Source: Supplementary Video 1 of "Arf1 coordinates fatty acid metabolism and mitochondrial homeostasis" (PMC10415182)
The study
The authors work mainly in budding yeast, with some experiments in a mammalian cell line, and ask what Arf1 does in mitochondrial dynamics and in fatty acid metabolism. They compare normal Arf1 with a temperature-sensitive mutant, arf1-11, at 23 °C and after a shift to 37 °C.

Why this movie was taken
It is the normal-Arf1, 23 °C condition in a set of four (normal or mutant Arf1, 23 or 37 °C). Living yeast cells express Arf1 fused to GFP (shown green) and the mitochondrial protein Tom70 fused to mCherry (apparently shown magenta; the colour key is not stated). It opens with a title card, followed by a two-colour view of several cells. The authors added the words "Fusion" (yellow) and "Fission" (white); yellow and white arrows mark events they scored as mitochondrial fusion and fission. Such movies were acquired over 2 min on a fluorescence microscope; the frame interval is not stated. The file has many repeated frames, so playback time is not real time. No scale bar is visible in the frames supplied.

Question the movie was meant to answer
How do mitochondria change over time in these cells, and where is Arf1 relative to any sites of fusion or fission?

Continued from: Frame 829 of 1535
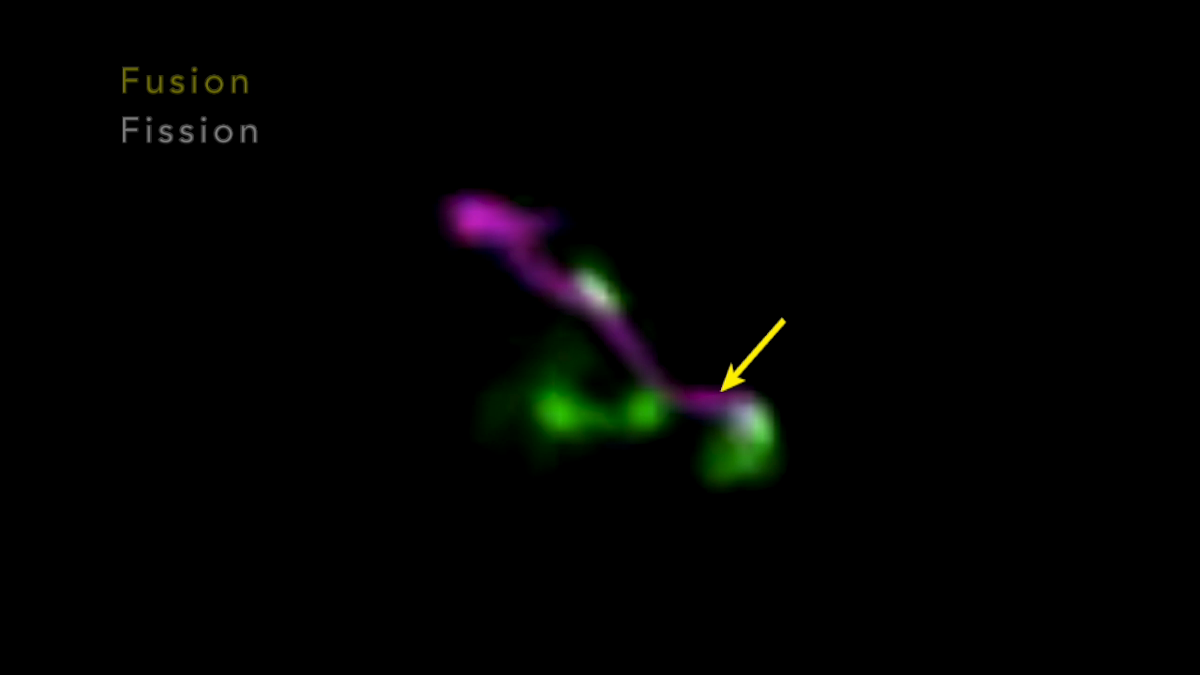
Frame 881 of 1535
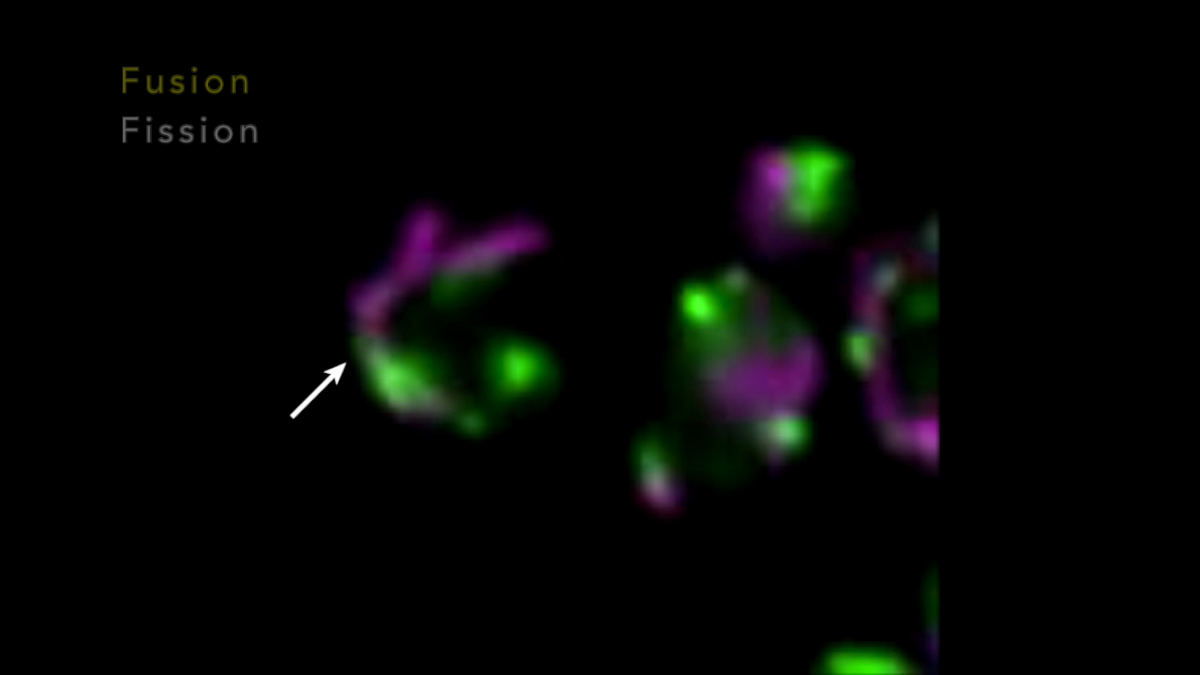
A third group of yeast cells now replaces the second, so nothing here continues the earlier join. In the arrowed cell, a mitochondrion curves along the cortex, with two Tom70-marked arms at one end and a lower stretch that largely overlaps an elongated Arf1 patch. The authors score fission where Tom70 dims at the start of that patch. The outline still looks nearly continuous, so this is probably the state before any cut, although strong Arf1-GFP overlap makes a narrow gap hard to judge.

Arf1 lies along the mitochondrion here rather than as a punctum at its tip. That could be Arf1 on the outer membrane or a Golgi or endosomal compartment pressed against it; the two are not resolved. A separate bright punctum sits away from Tom70, consistent with Golgi.

In unmarked neighbours, Arf1 puncta also abut mitochondria, including a broad Tom70 patch and a cortical tubule, so contact is again widespread. If Dnm1 divides the arrowed tubule, the lower piece should separate and move independently.

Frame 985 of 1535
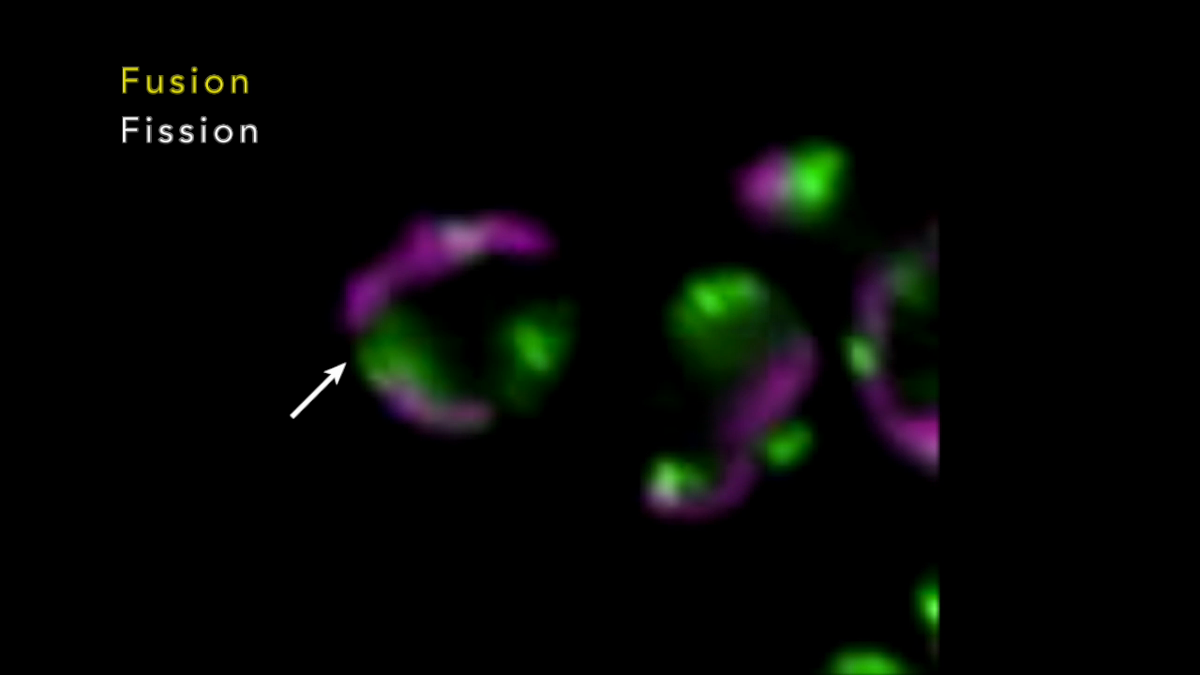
The arrowed mitochondrion appears to divide at the scored site. Its continuous outline gives way gradually: Tom70 fades from the stretch beside the arrow, the upper tubule ends in a blunt tip that stays put, and the lower piece becomes a distinct segment farther along the cortex. Dnm1 scission followed by sliding would probably produce this, although a thin or out-of-focus link could persist.

Arf1 is there before the break and remains in the gap as a more diffuse patch. Because Tom70 draws partly out from under it, much of this Arf1 probably sits on an apposed compartment rather than the outer membrane. The two upper arms meanwhile close into one outline, by fusion or by overlapping, and Arf1 overlaps that tubule without a cut.

In the neighbour, the broad Tom70 patch narrows and sends out a tubule that curves past one Arf1 punctum to reach a small Arf1-bearing mitochondrial piece. This unmarked contact could be fusion, or a pre-existing link coming into focus.

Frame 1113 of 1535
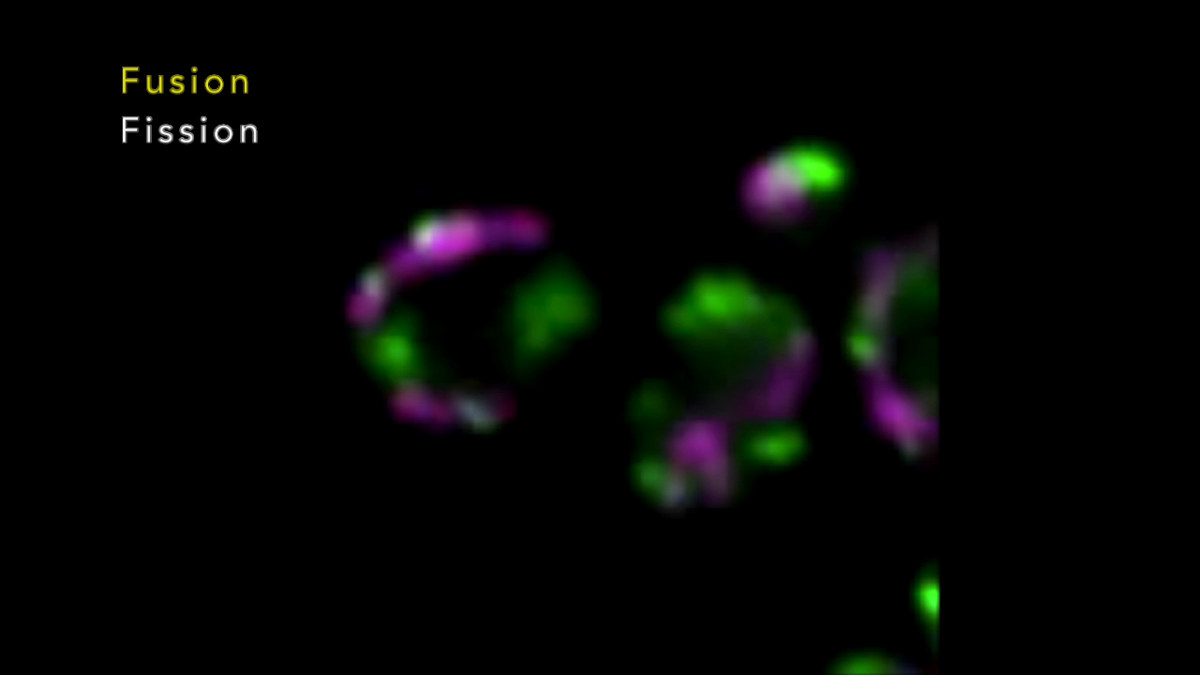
The arrowed mitochondrion stays divided, which strengthens the case for fission there. The upper tubule's blunt tip holds its place while the lower piece shifts and changes shape, as two independent ends would. Tom70 briefly reaches up into the Arf1 signal between them without bridging the gap. Arf1 in that gap condenses from a diffuse patch into a punctum, consistent with a Golgi or endosomal compartment. Another Arf1 spot brightens on the upper tubule without cutting it.

The neighbour's tubule stays joined to the small piece but thins farther back, beside an Arf1 punctum that stays put. Tom70 gathers in the joined lower part, which becomes compact and then moves back toward the upper part. A faint Tom70 trace comes and goes across the thinned stretch, so this could be Dnm1 scission or a stretched thread that refills. The small piece therefore keeps its new connection while the tubule that supplied it narrows, which may be passing mitochondrial material from the upper part to the lower.

Away from mitochondria, the arrowed cell's other Arf1 structure spreads and dims, perhaps as Arf1 leaves a maturing Golgi cisterna or as that cisterna tilts out of focus.

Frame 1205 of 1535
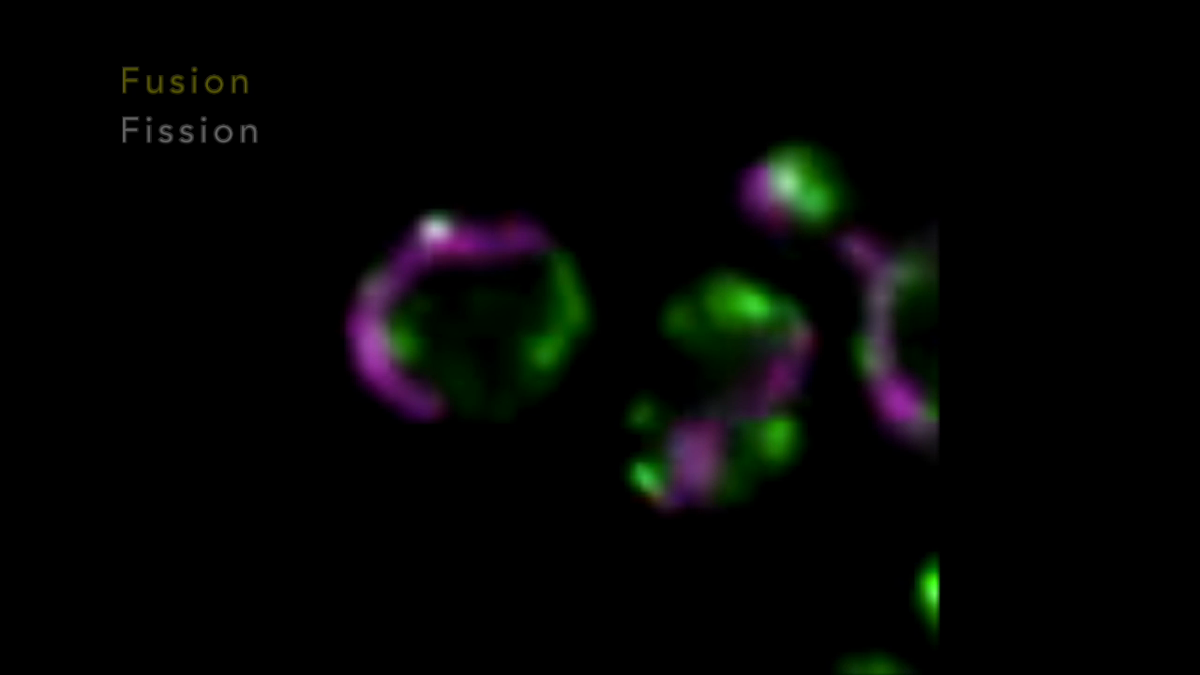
The arrowed cell rejoins its divided mitochondrion, probably by outer-membrane fusion. For the first half of the interval and somewhat beyond, the lower piece stays apart. It then loses Tom70 from its far end while its near end extends up the cortex, meets the upper tubule beside the Arf1 compartment, and fills into one thick, continuous outline. This suggests sliding along the cortex followed by Fzo1-dependent joining, although a hidden thread that refilled would also fit.

Arf1 occupies the gap before the join and ends against the tubule's inner side, which supports an apposed compartment. The Arf1 spot on the upper tubule persists without a cut, so contact again does not dictate outcome. The cell's other Arf1 structure stretches along the opposite cortex.

At the far neighbour, a mitochondrial tip grows toward a small round body holding Tom70 and Arf1, perhaps a bud. A faint Tom70 thread spans the space between them late in the interval, in one image, before the tip separates again, so they touch at most briefly.

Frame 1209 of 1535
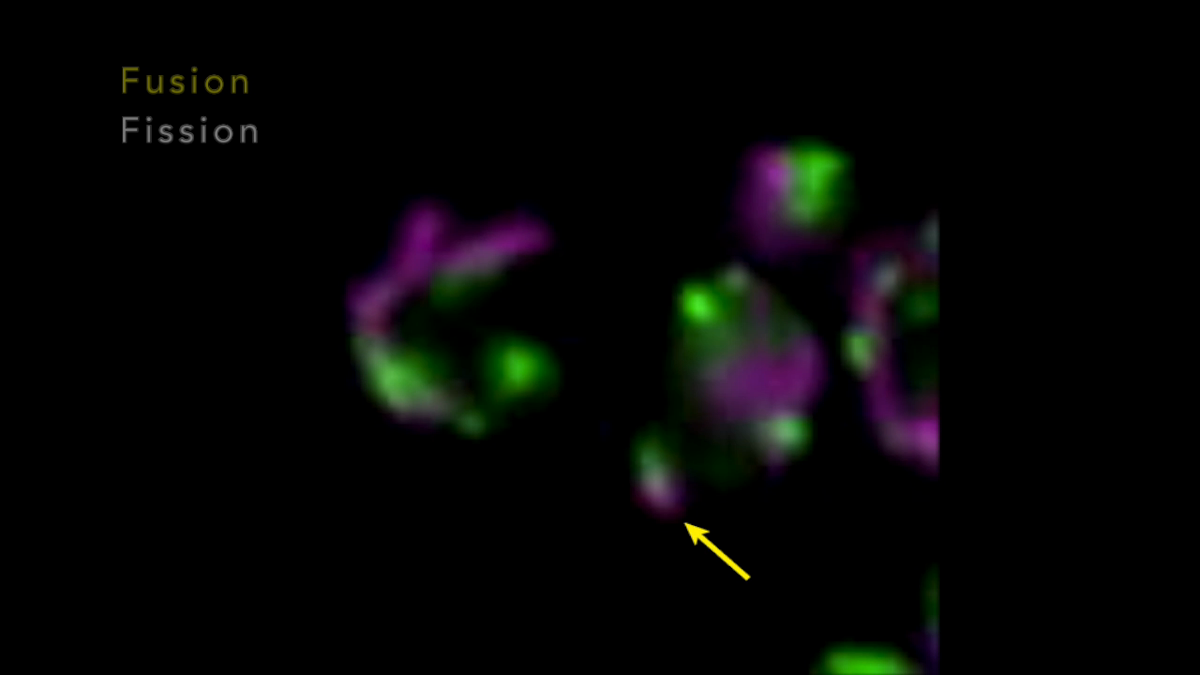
The same yeast cells are being shown again from the start of their recording, so the arrowed cell's mitochondrion has not reopened into two arms in an instant. Both arms, the lower stretch overlapping Arf1 and the separate Arf1 punctum all return at once, as at the opening of this clip. The rejoining I described therefore came at the end of the recording, and its stability cannot be tested.

The authors now score fusion in the neighbour, so the contact I called unmarked is one they counted. At this starting point, a small mitochondrial piece lies at the cell's edge, apart from the broad Tom70 patch, with only faint Arf1 haze between them. Arf1 already overlaps much of this piece, so it is there before the tubule arrives, on the outer membrane or on a compartment pressed against it. Another Arf1 punctum touches the broad patch away from the scored site. In the first showing the piece stayed joined once reached, while the tubule behind it thinned, so the junction and that thinner stretch need to be judged separately.

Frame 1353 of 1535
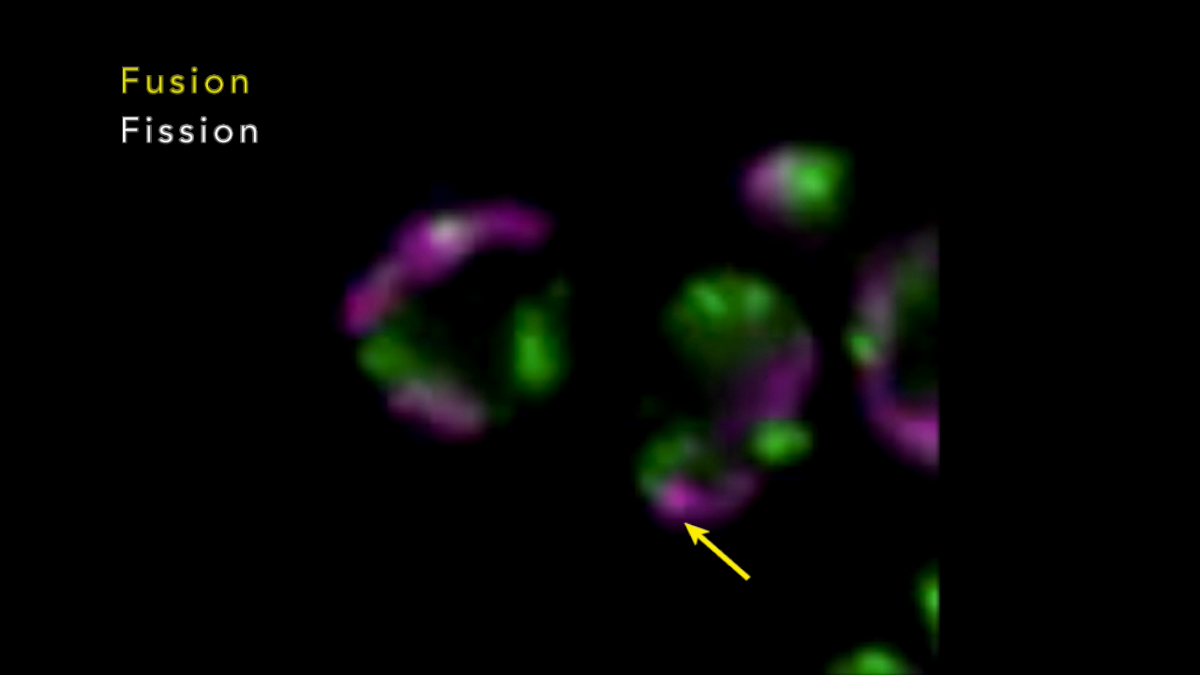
The neighbour cell's mitochondrion sends out a tubule that probably fuses with the small piece. The broad Tom70 patch narrows as the tubule grows past an Arf1 punctum, bends toward the piece and meets it about midway. Their shared Tom70 outline then persists. Tom70 finally strengthens at the junction, where the small piece had been dim, as expected if it can diffuse through joined outer membranes, although the tubule's tip sliding under the piece would look similar.

Near the end the tubule thins well back from the junction, beside the other Arf1 punctum, while the scored junction still holds. The new segment may be passing to the lower piece; if that piece lies in a bud, this could be Myo2-driven inheritance, but no cell outline shows it.

Arf1 is at the piece before contact, gathers over the junction as it forms, then spreads along its inner side. This order permits a local role but does not prove one.

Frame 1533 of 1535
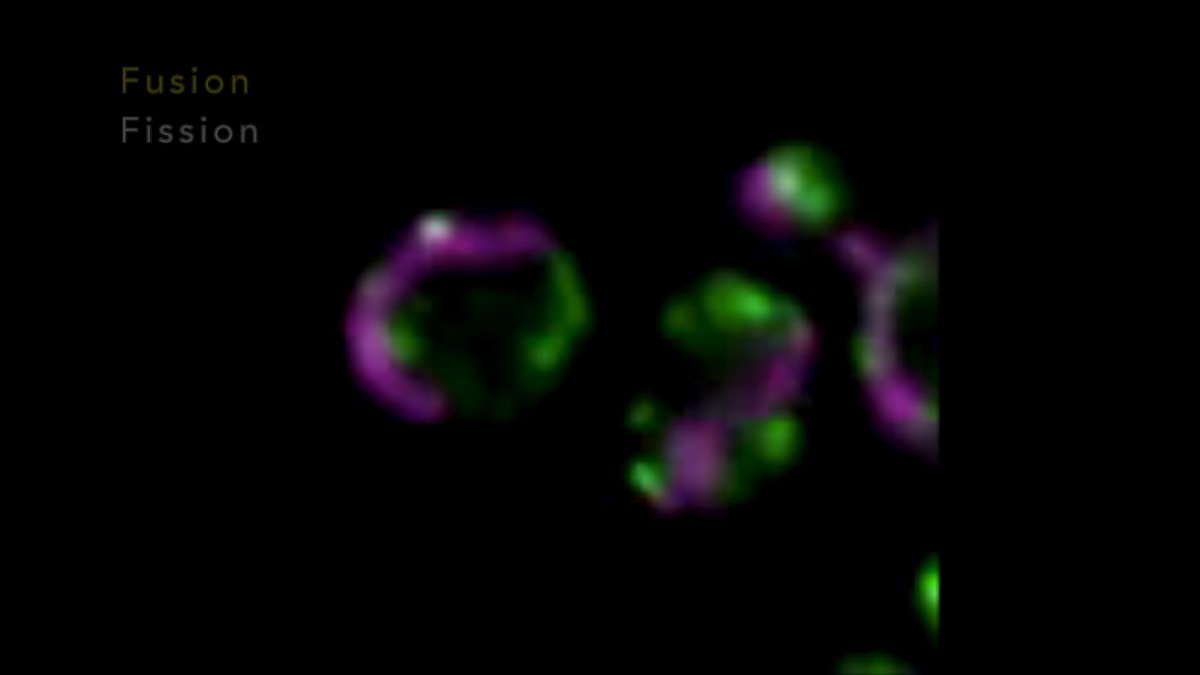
The neighbour's newly joined mitochondrion contracts as one body, the best support for the scored fusion. Its curved outline first folds, then shortens into a compact mass that moves back toward the upper mitochondrion, while a tapered Tom70 tip still reaches the former junction. That is expected of continuous outer membranes, although overlapping pieces packed together could look similar. As the body arrives, Tom70 between it and the upper part returns to almost full strength, then weakens without vanishing. The thinning behind it was therefore either a stretched or defocused link that refilled, or a Dnm1 cut followed by renewed contact; Tom70 alone cannot tell these apart.

Arf1 disperses from its cap over the junction into puncta at the cell's edge, one still beside the tip, while the Arf1 compartment near the thin link spreads along the compact body and then condenses. Mobile Golgi or endosomal elements would behave this way.

The arrowed cell's rejoining is the same event replayed, not a second one. Across the clips, Arf1 is near scored fusions and fissions but also near quiet stretches, so whether it acts there must come from the arf1-11 comparison.

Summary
Yeast mitochondria form cortical tubules remodelled by fusion, fission and movement, here outlined by Tom70. Arf1 concentrates in puncta and patches, probably mostly Golgi or endosomal, over a cytosolic haze. Times are frame numbers. Each clip holds about 44 different images; if a clip spans the full 2 min, they are about 2.7 s apart.

In the first cells (133–457), a mitochondrial piece crosses a clear gap to an Arf1-rich junction; the Tom70 link is made by about 310 and lasts to the end, thinner late on. In the second recording (505–829), a thin link to a small piece appears only at about 580–610, opens beside Arf1, and returns at about 745 to stay. In the third, the arrowed mitochondrion is continuous, separates at about 946–955, stays divided, and rejoins by 1186. A neighbour's tubule reaches a small piece, and the joined outline later contracts together (1209–1533, replaying the same recording). Dnm1 scission and Fzo1-dependent fusion probably explain these changes, but neither protein was imaged.

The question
The movie answers partly. Mitochondria extend, thin, separate and rejoin within its 2 min. The strongest scored fission is the arrowed cell at 881–1113, where a continuous tubule gives two ends and the lower piece moves independently. Four joins last or move together: 310–457, 745–829, 1186–1205 (not marked by the authors) and 1284–1533.

Arf1 is near these sites beforehand and stays in the area as the outline changes, but the closeness is not exceptional: from about a tenth to a half of the Tom70 outline in view lies as near to an Arf1 peak as the scored sites do. Arf1 also touches stretches that neither break nor join (693, 1113, 1533). Whether it lies on the outer membrane or an apposed compartment is unresolved. In the companion movies, the authors mark both fusion and fission with normal Arf1 at 37 °C and arf1-11 at 23 °C, but only one fusion and no fission in three arf1-11 clips at 37 °C. That fits a need for Arf1 activity, though a few chosen clips are not a count and do not show that Arf1 acts at the site.

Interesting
First, two mitochondria separate and rejoin at nearly the same place (505–829; 881–1205). A cell with Tom70-mCherry and no Arf1-GFP also opens and closes a break at one place (Supplementary Video 5, third clip), so the tagged Arf1 is not required for the pattern. Daughter ends may be held close, or a thread may persist undetected. In human cells, ER-linked sites gather both fission and fusion machinery [PMC9725753]; in yeast, ER-linked constrictions usually resolve into separate tips in 15–60 s [PMC3654481]. I am fairly sure of the pattern, unsure of the cause. Fast three-dimensional imaging with Dnm1, an ERMES marker and photoactivated matrix GFP would distinguish these.

Second, an Arf1 spot stays on the arrowed cell's upper tubule without a visible cut (1113–1533). It might be a lasting contact serving lipid exchange rather than remodelling. Persistence is fairly clear; function is speculative. Golgi, endosome and lipid-droplet markers, plus contact-site mutants, would test it.

Third, the neighbour's tubule joins the small piece and then thins far behind that junction (about 1344–1434), while Tom70 gathers in the joined part. This may pass mitochondrial material from one part of a cell to another, perhaps into a bud. The sequence is clear; the bud and the motor are guesses. A cell-wall stain with Myo2 or Mmr1 mutants would test it.

